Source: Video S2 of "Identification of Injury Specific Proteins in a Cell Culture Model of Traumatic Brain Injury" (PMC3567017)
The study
The authors grow mixed cultures of neurons, astrocytes and oligodendrocytes, without microglia, from embryonic day 14 mouse cortex (neurospheres dissociated and differentiated for 8 days). They cut some cultures with a scalpel and study the cells and proteins afterwards.

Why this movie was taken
It is the uninjured control, with no scalpel cut, for a matching movie of a cut culture. It is a single grey transmitted-light view (it looks like phase contrast) with no fluorescent marker, filmed in a live-cell recorder at 37°C. The paper recognises neurons by a round to oval cell body with an extending axon and dendrites, and astrocytes by round nuclei and a often vacuolised appearance, frequently covered in dead cells and debris; oligodendrocytes are few and hard to recognise. Filming lasted 24 h; the caption says one image every 10 min (the methods say 5 min), played at 7 frames per second. A small scale bar at lower left is labelled 10 µm. No clock is printed.

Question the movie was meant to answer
How do the different cells in an uncut culture behave over a day, in terms of movement, division and handling of debris?

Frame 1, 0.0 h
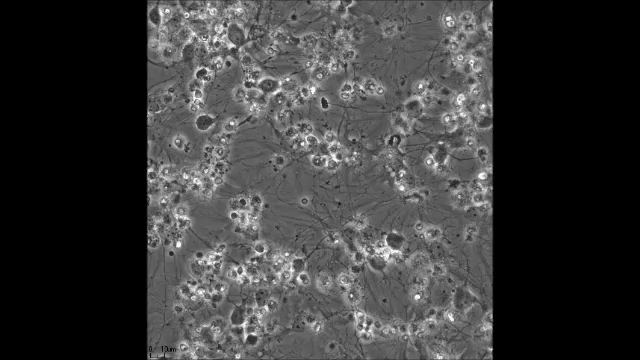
This culture is a small piece of cortex rebuilt without its immune cells. Neural stem cells from embryonic mouse cortex have differentiated for about eight days into neurons, astrocytes and a few oligodendrocytes. The neurons extend axons and dendrites over and between astrocytes, which spread thinly, support them and, in other work, can engulf dying cells. With no microglia present, any active clearance probably falls to the astrocytes. This uncut dish shows how much movement, division and debris handling goes on without injury.

At the start the neurons look intact. Several have smooth, compact round or oval bodies that stand up enough to carry a phase halo; one tapers into a single process, and another, spindle-shaped, shows a clear nucleus and nucleolus. Fine neurites cross the flat, low-contrast areas between the cell groups, where thinly spread astrocytes probably lie, though their borders are hard to see.

The culture already carries a heavy load of death. Clusters of small, round, refractile bodies, probably dead cells and fragments left from dissociation and differentiation, collect in patches that likely sit on astrocytes. Some may instead be vacuoles within them; a single frame cannot separate attached from engulfed material, or show who is moving or dividing.

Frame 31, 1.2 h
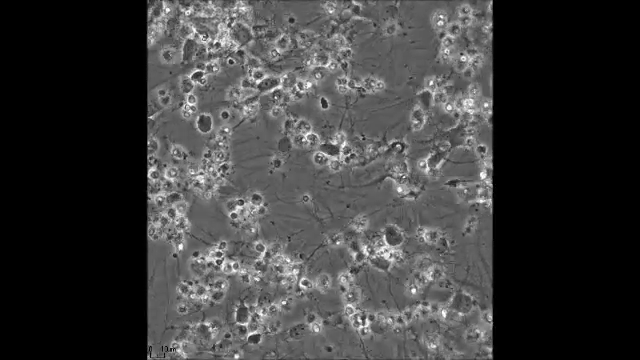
Even without injury, the cells keep reshaping and moving over the first hour. The body that tapered into a single process has drawn it in and rounded up, detectably by about 0.8 h. My earlier reading of it as a neuron is now less secure: it could be a retracting neuron or a dividing-type cell rounding before mitosis, and no division is visible yet. The spindle-shaped cell with a clear nucleus has become slimmer, and a small cell near the right edge has stretched into a spindle. Beside a debris patch, a smooth, rounded protrusion appears by 0.4 h and persists, probably actin-driven membrane extension or a bleb.

Several debris patches shift or rearrange by a few micrometres while keeping much of their grouping, which suggests that living cells beneath, probably astrocytes, drag them along. That supports attachment but does not show engulfment. Some fine neurites fade, but slight defocus could explain this, so I would not call it neurite loss.

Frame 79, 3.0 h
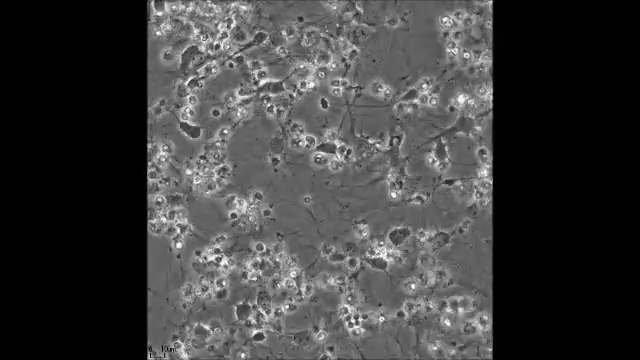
A cell at lower right goes into division. The broad, tented cell pulls in its process by 2.3 h, becomes a smooth, haloed sphere by about 2.6 h and stays so to 2.9 h. At 3.0 h two small lobes with a seam between them lie in its place. Rounding and splitting within about half an hour fit mitosis and the start of cytokinesis, probably driven by cortical actomyosin and then a contractile ring, though chromosomes are not visible. Some cells therefore still cycle in this uncut culture.

Other living cells are motile, alternating between rounded and stretched shapes. The left cell that had rounded up becomes angular by 3.0 h, still as one cell, so retraction before repolarising fits better than rounding before mitosis. On the right, a flat, ill-defined cell develops a thick tapering process by about 2.1 h, which then changes angle. Its neighbour goes from oval to tapered while small refractile bodies stay at its rear. Near them a broad, curved membrane sheet withdraws between 1.5 and 2.1 h and the debris around it gathers into a tighter clump, which suggests that living cells, perhaps astrocytes, drag attached debris; engulfment remains unproven.

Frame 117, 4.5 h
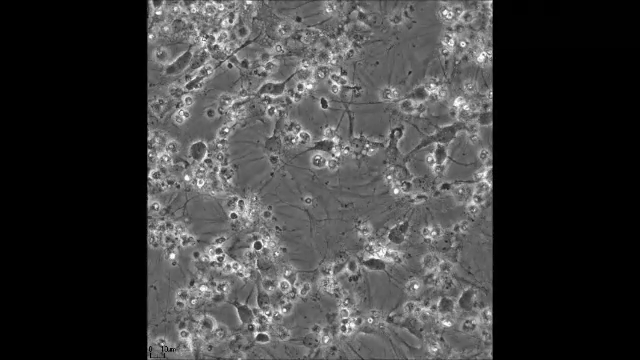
The lower-right division completes, and its two daughters behave differently at once. Two dark bodies stand side by side by 3.2 h. One soon builds an upward process, which becomes a thick taper around 4.0 h and shortens by 4.5 h, while its sister stays rounded among the debris. Restored adhesion and actin outgrowth after cytokinesis probably drive the spreading. Mature neurons do not divide, so the mother was a progenitor, an immature neuronal cell or glia; its shape alone does not say which.

Elsewhere a cell is advancing its body into a process it built earlier. The flat cell on the right keeps its tapering process pointed toward the hooked cell, and from about 3.8 h its body flows into that process, which thickens as the old position empties. Process first and body second resembles the translocation of migrating neurons in other work (PMC7490296), though its identity is unproven. Its neighbour shortens from tapered to oval, still carrying refractile bodies.

The angular cell on the left rounds by about 3.7 h and moves about a cell length by 4.5 h, staying single; the large notched cell becomes tapered, further evidence against division there. Many fine fibres sharpen together around 4.0 h, so focus probably explains both this and their earlier fading.

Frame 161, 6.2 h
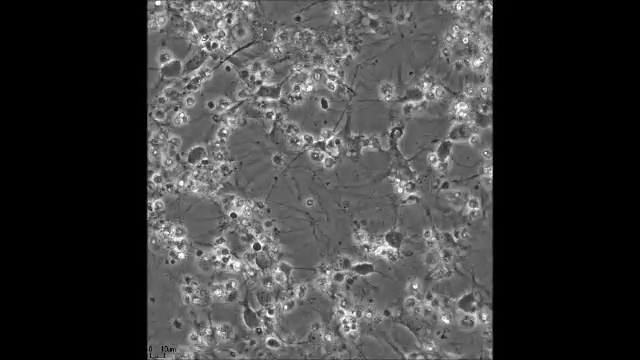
Cell movement here is reversible rather than steadily directed. The flat cell on the right, which had been advancing into its tapering process, pulls its body back and is compact by 6.2 h, with at most a thin strand where the thick process lay. That corrects my earlier emphasis on directed migration: the advance was more likely one cycle of extension and retraction, probably driven by actomyosin with weak adhesion at the front.

Other cells change shape too. At lower left, a cell with a forked process straightens, keeping one thick process. The tapered cell beside the bright debris clump rounds up against it by about 5.6 h. A neighbouring spindle shifts several micrometres, trailing a thin process.

The two lower-right daughters diverge in fate or position. One stays a compact, dark cell throughout, while its sister turns mottled by about 5.2 h and is lost among the debris by about 6.1 h. It may have died soon after division or slipped beneath the debris; nothing here separates these. A lower-left debris patch loosens into two clumps, so gathering is also reversible, while nearby dark spheres, perhaps dead cells, barely move. Engulfment remains unproven.

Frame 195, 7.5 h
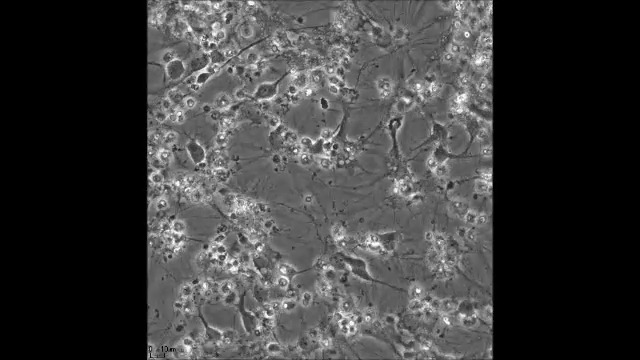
The culture's motile cells swing back from contraction to extension, and several become branched or bipolar. On the right, where I had followed one compact cell, two bodies appear at about 6.5 h. One extends a thick upward process by 6.7 h and a second, lower branch by about 7.2 h; the other flattens and carries its own downward process by 7.0 h, and a thin arc joins them for a while. I saw no rounded, haloed stage beforehand, so two overlapping cells separating fits better than division. The oval cell below keeps its refractile cargo, rounds, then sends a process to the right by 7.5 h. This probably reflects actin and microtubule outgrowth as contractility relaxes.

The spindle near the central debris clump turns, broadens, then stretches into a bipolar shape with a long process. The rounded left cell elongates, and the hooked cell slims to a stalk.

Two dark spheres at lower left are no longer evident, but focus shifted as the fibres sharpened around 6.6 h, so their loss is not evidence of clearance. Engulfment remains unproven.

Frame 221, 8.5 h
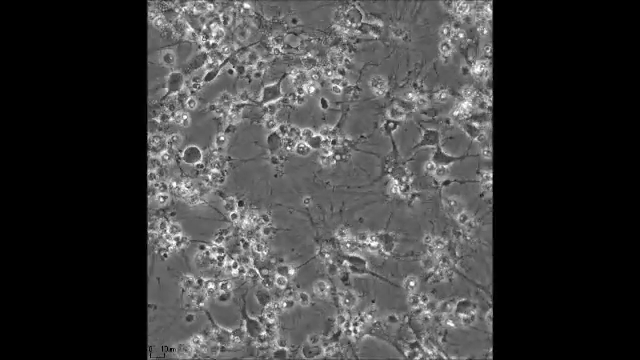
The left cell that had elongated now rounds up, making it a new candidate for mitosis. It is still pointed on one side at about 8.0 h, then becomes a smooth, haloed, nearly round body by 8.4 h that persists at 8.5 h. Cortical actomyosin and loss of adhesion probably drive this. The same cell rounded earlier without dividing, its outline is about as large as in those earlier roundings, and no furrow is visible, so another contraction cycle is at least as likely.

Other cells are repolarising. The right-hand cell withdraws its lower-left process, is compact around 8.0 h, then extends several arms to become multipolar. Its neighbour keeps its rightward process and two refractile bodies at its rear, showing stable attachment rather than clearance. At upper left, a round cell becomes angular with a downward process.

Fine processes near the upper right thin or look beaded while fibres elsewhere stay visible, so local retraction is possible, though focus may contribute.

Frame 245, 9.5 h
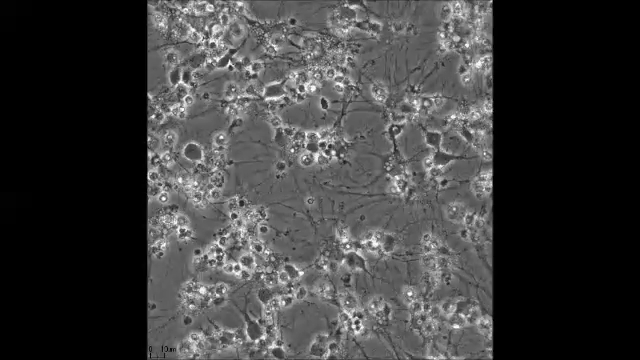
A second cell division takes place, at upper left. The cell that had put out a downward process loses it and becomes oval by about 8.9 h. It shrinks to a small round body by 9.2 h, turns strongly refractile at 9.3 h, and at 9.5 h two similar, closely paired bodies lie in its place. Rounding, brightening and splitting within about half an hour fit mitosis and cytokinesis, although the chromosomes and furrow cannot be seen. Mature neurons do not divide, but the caption of the matching cut culture reports proliferating cells that carry the neuronal marker βIII tubulin and are not fully mature. The mother could therefore be an immature neuronal cell as well as a progenitor or glial cell.

The left sphere stays single and becomes slightly angular, so a contraction cycle now fits it better.

Astrocytes can be picked out near the top centre: flat cells with round nuclei, their cytoplasm packed with small, bright vesicles, which probably correspond to the vacuolised look the paper describes. Sharper focus may add to their clarity.

Elsewhere, the upper-left spindle shortens and shifts toward its leading process, the spindle near the central debris clump loses much of its long process, and the right-hand cell draws in its lower-left arm. Debris patches rearrange, but engulfment remains unproven.

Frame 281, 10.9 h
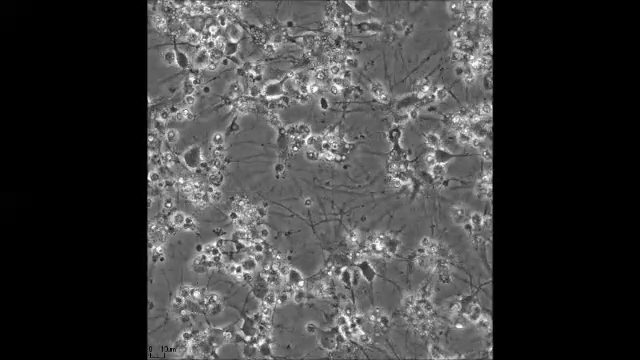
The right-hand multipolar cell is now leaving its spread state. It rounds by about 10.4 h, shrinks to a small angular body by 10.6 h, and at 10.9 h only a small, refractile, granular body marks its place. Contraction before mitosis would look like this, but so would early death or movement out of focus; whether two cells emerge should help decide. Its neighbour stays polarised, with its long rightward process and attached refractile bodies.

The upper-left daughters separate and take different paths, which strengthens the case for division there. One slides along a flat, speckled neighbour between 9.9 and 10.2 h and comes to rest beside the debris. The other stays near the division site and builds an upward process, so that it is tapered by 10.9 h. Daughters here regain adhesion and polarity within about an hour.

At lower centre, a second body appears beside the elongating cell by 10.6 h, and both then show downward processes. Without rounding beforehand, a migrating neighbour fits better than division. The left sphere becomes angular and pointed, still single, supporting a contraction cycle.

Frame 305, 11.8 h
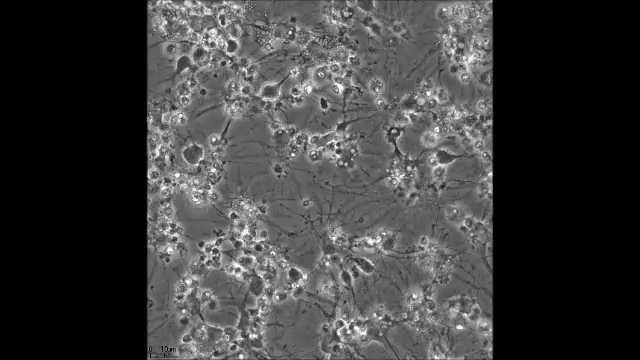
The right-hand cell is most likely dying rather than dividing. Its small, granular remnant swells by 11.0 h into a larger, rough-textured sphere, which grows paler from about 11.5 h and is a faint disc by 11.8 h, with no daughters emerging. Shrinkage followed by swelling and loss of contrast fits apoptosis passing into secondary necrosis as the membrane fails, though no death marker confirms it. No neighbour visibly engulfs this body.

A second cell probably begins to die at lower centre. One of the two bodies with downward processes develops bright patches at its surface around 11.5 h, withdraws its process and becomes a mottled oval by 11.8 h, while its partner keeps its own process. Blebbing would look like this. Debris is therefore still being produced without injury.

The polarised neighbour of the right-hand cell survives, keeping its rightward process and adding a thin leftward one by 11.7 h, toward the vacuole-bearing stalked cell, whose stalk thins.

Elsewhere the shape cycles continue. The tapered upper-left daughter loses its upward process, rounds, and puts one out below, reversing polarity. The left cell rounds again, still single. A tapered cell with a branching process also emerges beside the central debris by about 11.5 h, probably by migration.

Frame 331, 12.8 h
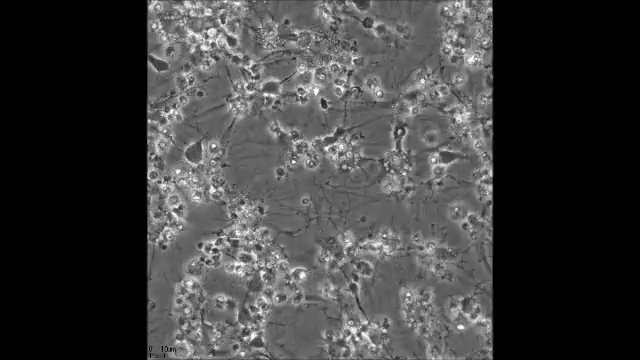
Several cells now translocate, moving the body toward or into a process they have already built. The upper-left daughter turns from its downward process to face the left edge, is compact around 12.3 h, then elongates again and travels about a cell length by 12.8 h. At lower centre, the spindle's body shifts down toward its process, which thickens. Actomyosin pulling the body along adhesions made at the front probably drives both moves. The stalked cell narrows as its stalk thickens, probably by cytoplasm flowing in, and keeps its vacuole-like inclusion. Beside the central debris, the branched cell exposes more of its body.

The spindle's oval partner does not follow. It pales into a mottled, rimmed disc by about 12.5 h and lies still, so it is probably dying as its membrane fails, a second such loss within two hours.

The left sphere repolarises into a teardrop with an upward process, still single, fitting another contraction cycle.

The dying right-hand cell persists as a faint ring, consistent with lost membrane integrity. No cell has cleared it an hour later, so any engulfment here is slow or absent.

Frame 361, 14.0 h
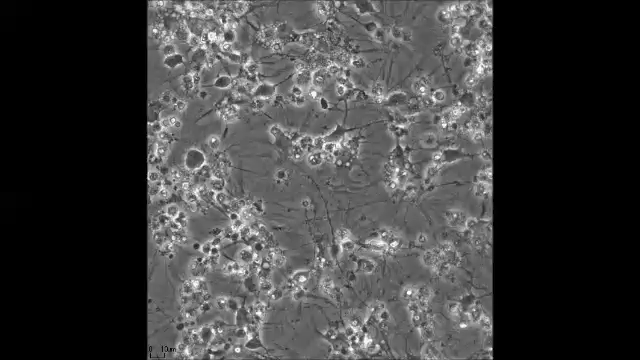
Long-range translocation now dominates, and cells reverse polarity as they travel. At left, a cell comes into view by about 13.5 h, stretches into a spindle, and is a compact oval some 35 µm further right by 14.0 h. The upper-left traveller instead rounds by 13.4 h and heads back, so its earlier run was not sustained. At lower centre, the spindle reverses: between 13.4 and 13.8 h its body moves up into a new, long upward process and leaves the old downward one behind as a thin trailing thread. In related cultures, neurons migrate long distances over the astrocyte layer, and without injury they move without apparent goal (PMC3312890), so young neurons are the likeliest travellers, although nothing here labels them.

The stalked cell's head shrinks around its inclusion by 14.0 h, and a dark swelling lies at the foot of the stalk. Cytoplasm may have shifted down the stalk, or the swelling may belong to the vesicle-filled cell there.

The left teardrop rounds again without dividing. The dying cell's faint ring remains, still uncleared more than two hours on, and the mottled disc at lower centre has not moved either.

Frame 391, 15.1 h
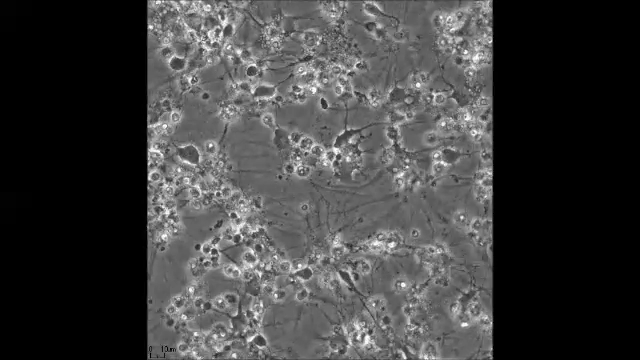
Cells keep translocating and reversing polarity. At lower centre, the body with the long upward process slides about 20 µm the other way between 14.4 and 15.1 h, into a long downward process, while its old process becomes thin and beaded. Microtubules and actomyosin probably pull the nucleus toward the new front; this shows reversal by body movement rather than by turning.

To its left, a broad, flat lamella with a bright curved edge spreads by 14.4 h, holds until about 14.7 h, then collapses by 15.0 h, leaving a compact, tapered cell. Loss of adhesion followed by contraction probably drives this, and it shows how thin, nearly invisible cells occupy the seemingly empty areas.

The stalked cell's head fills out again around its inclusion from about 14.1 h, so the earlier shrinkage was transient. The left cell becomes angular again, still single. The dying cell's ring remains uncleared.

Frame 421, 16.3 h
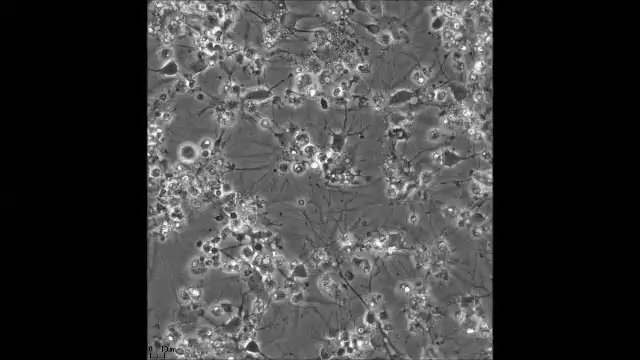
Migrating cells now cover tens of micrometres, and much of the movement comes in bursts. At lower centre, the spindle creeps down its leading process until about 15.7 h, then its body advances quickly, ending roughly 30 µm from its 15.1 h position with a long, thin process trailing behind. This resembles the saltatory movement of migrating neurons, which alternate process extension with translocation of the body (PMC7490296), though the cell's identity remains unproven. A spindle above the central debris travels even faster, about 55 µm between 15.7 and 16.3 h behind a long leading process, then becomes compact at the upper-right debris patch. The upper-left cell stays rounded until about 16.1 h, then abruptly polarises toward the left edge.

At the top edge, a large oval cell probably dies. It pales between 15.0 and 15.3 h and by 15.5 h is a rimmed, pale disc with a small core, while its process thins to a thread ending in a dark clump. Loss of contrast with swelling suggests a failing membrane.

The left cell rounds into a smaller sphere with a much thicker halo than in any of its earlier roundings, which now makes mitosis the likelier reading. The stalked cell shrinks to a dark, granular clump as its stalk fades, either retracting or dying. The earlier dying cell's ring still appears uncleared.

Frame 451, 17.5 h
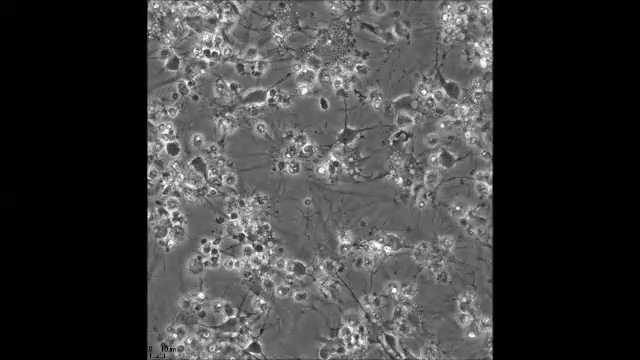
The left cell divides, giving the clearest of the divisions seen in this uncut culture. Its smooth, haloed sphere persists to 16.5 h, and by 16.7 h two similar, smaller bodies sit side by side in its place. They flatten, then separate by 17.3 h: one briefly stretches toward the left edge before becoming compact again, while the other tapers into a process pointing away from its sister. This sequence fits mitotic rounding, cytokinesis by an actomyosin ring and daughters regaining adhesion and polarity, although chromosomes and furrow are not resolved. Its many earlier roundings, with a larger outline and thinner halo, still fit shape cycles. The mother was not a mature neuron; an immature neuronal cell, a progenitor or glia all remain possible.

Elsewhere, the upper-left cell withdraws its leftward process by about 16.7 h and stays compact. A flat cell at upper right narrows into a teardrop with a long upward process, and the central branched cell becomes star-shaped, with longer arms.

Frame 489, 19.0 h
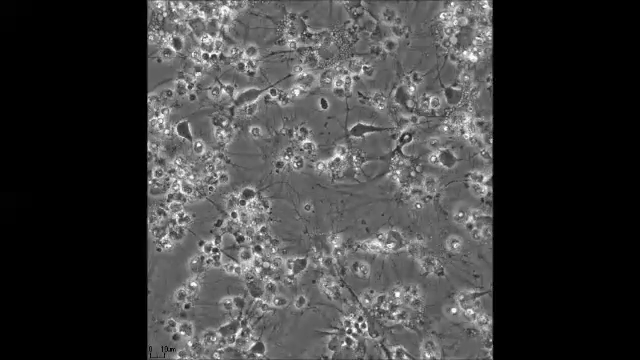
The two daughters of the left-hand division now go separate ways, so newly divided cells here become migratory within about two hours. The compact daughter extends an upward process by 17.8 h, moves its body along it to about 25 µm away by 18.4 h, then partly reverses and tapers downward. Its sister follows its existing process the other way in one jump between 17.6 and 17.8 h, and settles against a debris patch with a new rightward process. Actomyosin and microtubules probably drive both moves. In related cultures neurons migrate while astrocytes move only their processes (PMC3312890), so this motility favours young neuronal daughters or their precursors over astrocytes, though it does not prove their fate.

The star-shaped central cell becomes a spindle by 18.0 h, thickening its rightward arm; one process is probably being stabilised as the leading one. The stalked cell regrows a branching stalk and shows its ring-like inclusion by 18.4 h, so its collapse at 16.3 h was retraction, not death.

Above it, a cell broadens around refractile spheres, one of which overlaps its edge around 18.0-18.5 h. This could be early engulfment or simple wrapping, and uptake remains unproven.

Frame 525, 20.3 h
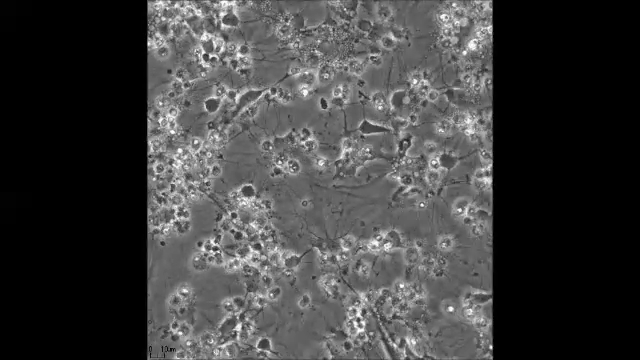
The upper daughter of the left-hand division stays migratory. It turns from its downward taper, stretches toward the long spindle at upper left by 19.4 h, and ends as a compact cell beside it, about 25 µm from its 19.0 h position. Its sister remains at the debris patch and rounds after briefly extending, so their motility differs, probably through adhesion or local cues rather than settled fate.

The central spindle's body swells into its leading process, which becomes a short, broad wedge by 20.1 h. This fits actomyosin drawing cytoplasm forward, though the body itself advances only several micrometres. The stalked cell loses its branching stalk by 19.4 h and wraps compactly around its persistent inclusion. At lower centre, a compact cell regrows a process by 20.1 h, which reaches a flat area with radiating fibres.

The cell beside the refractile spheres first rounds, then one sphere overlaps its body from 20.1 h. This is compatible with uptake, but the sphere could simply lie above or below it.

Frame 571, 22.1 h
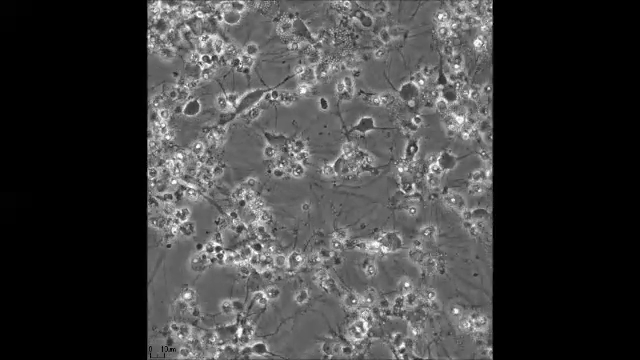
The cells still switch between polarity programmes, and the best engulfment candidate now fails. The sphere that overlapped the cell at 20.3 h still lies across its body at 20.9 h, but slides to its margin by 21.1-21.3 h and sits outside the edge at 22.1 h. Uptake therefore looks unlikely: the sphere more probably stayed attached to the surface of the cell, which meanwhile extends a thin upward process.

At the top of the upper-left debris, another cell is probably dying. It loses its two processes and rounds by about 21.1 h, then pales from 21.7 h into a disc with a bright rim by 22.1 h, as if its membrane were failing.

The central spindle's advance also reverses. Its wedge thins to a fine strand by 21.2 h as the body compacts, and a leftward process grows by 21.6 h, leaving it multipolar. Cytoplasm probably drained back as the leading adhesion weakened. The stalked cell re-elongates, then shortens by 21.8 h, keeping its inclusion.

At upper right, a tapered cell with a long upward process and a rounder body become distinct by 21.8 h; without prior mitotic rounding, separating neighbours fit best. The upper daughter, still compact, drifts about 14 µm left, while its sister is lost among debris.

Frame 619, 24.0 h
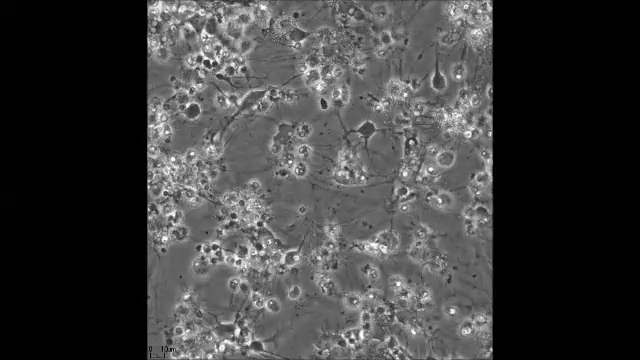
The uncut culture ends the day still remodelling, with growth beside probable death. The central multipolar cell adds a downward process by 22.8 h, which lengthens and branches to about 20 µm by 24.0 h, probably through actin and microtubule outgrowth.

At upper right, the rounder body stays joined to the tapered one as two lobes until 23.4 h, then a single teardrop remains beneath the upward process. My reading of separating neighbours now looks wrong: one cell probably pulled its nucleus into a swelling of its leading process, as migrating interneurons do in other work, though overlap is possible.

The former engulfment candidate becomes a granular cluster by 22.7 h, consistent with apoptosis. The right-hand polarised cell, which has carried refractile bodies at its rear since the first hours, turns into a pale, rimmed disc at about 23.0 h; its rightward process beads and is gone by 23.3 h. The upper-left disc also fades further. In related cultures, contact with dead cells killed most of the neurons tracked, mainly within four hours (PMC3312890). Contact could have contributed here, but one of these cells survived it for most of the day, so the link is a guess. Debris thus accumulates without injury, and I saw no proven engulfment all day.

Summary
This microglia-free cortical culture combines highly motile cells, repeated division, continuing cell death and a standing load of debris. From 1 h to 8 h, cells cycled between rounded, tapered and branched shapes, probably through changing actomyosin contractility and adhesion. From about 12 h, some moved their bodies tens of micrometres along processes, with frequent reversals; one spindle covered about 55 µm between 15.7 and 16.3 h. Three cells rounded, split in two and gave separate daughters: at lower right (2.6–3.2 h), upper left (9.2–9.5 h) and left (16.3–16.7 h). Daughters repolarised within about an hour, and both left-hand daughters were migrating by 19 h. Six cells probably died, most of them turning into pale, rimmed discs: on the right (10.6–11.8 h), at lower centre (11.5–12.5 h), at the top edge (15.0–15.5 h), at upper left (from 21.7 h), above the stalked cell (22.7 h) and the right-hand polarised cell (23.0 h). Meanwhile a central cell alternated between star and spindle shapes and ended multipolar with a new branching process. Debris patches were dragged, gathered and loosened, probably by underlying astrocytes, but stayed abundant throughout.

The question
The movie answers this partly. Movement is clear: most identifiable living cells changed shape, and several migrated, usually reversibly (7.5, 11.8, 14.0, 16.3 and 19.0 h). This fits related uncut cultures, where neurons move without apparent goal over astrocytes that move only their processes (PMC3312890). Division is regular but not frequent: three clear events in this field in a day. The mothers were not mature neurons; immature neuronal cells, progenitors or glia remain possible. Debris handling is the weakest part. Clumps move with cells and regroup (3.0 and 6.2 h), and flat, vesicle-filled cells with round nuclei, probably astrocytes, lie among them (9.5 h), yet I saw no proven engulfment; the best candidate failed at 22.1 h. Unlabelled phase contrast cannot assign most cell types or distinguish attached from internal bodies. Any effect of injury requires a measured comparison with the matching cut culture.

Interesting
First, the dividing left-hand cell rounded and respread several times before mitosis, and only the last rounding shrank to a small sphere with a thick halo. The earlier ones could be ordinary contraction cycling or delayed mitotic entry. I am confident of the shapes, but not of a link. A FUCCI cell-cycle reporter with labelled histone would test it, and a βIII-tubulin reporter would show whether the mother was an immature neuronal cell.

Second, the upper-right cell appeared as two joined lobes until 23.4 h, then as one teardrop under a long process. This suggests a nucleus moving into a swelling, as in migrating interneurons; my confidence is moderate to low because overlap is possible. Nuclear and centrosome labels with a neuronal reporter, plus myosin II inhibition, would test it.

Third, cells kept dying without a cut, and the first two discs stayed uncleared for hours. In related cultures most neurons touching dead cells died, mainly within four hours, and astrocytes protected them by collecting corpses (PMC3312890). Here the right-hand polarised cell carried refractile bodies for most of the day before turning into a disc, so contact alone may not be enough; a causal link is speculative. Annexin V, propidium iodide and caspase imaging with labelled astrocytes, and adding microglia, would test death mode and clearance.

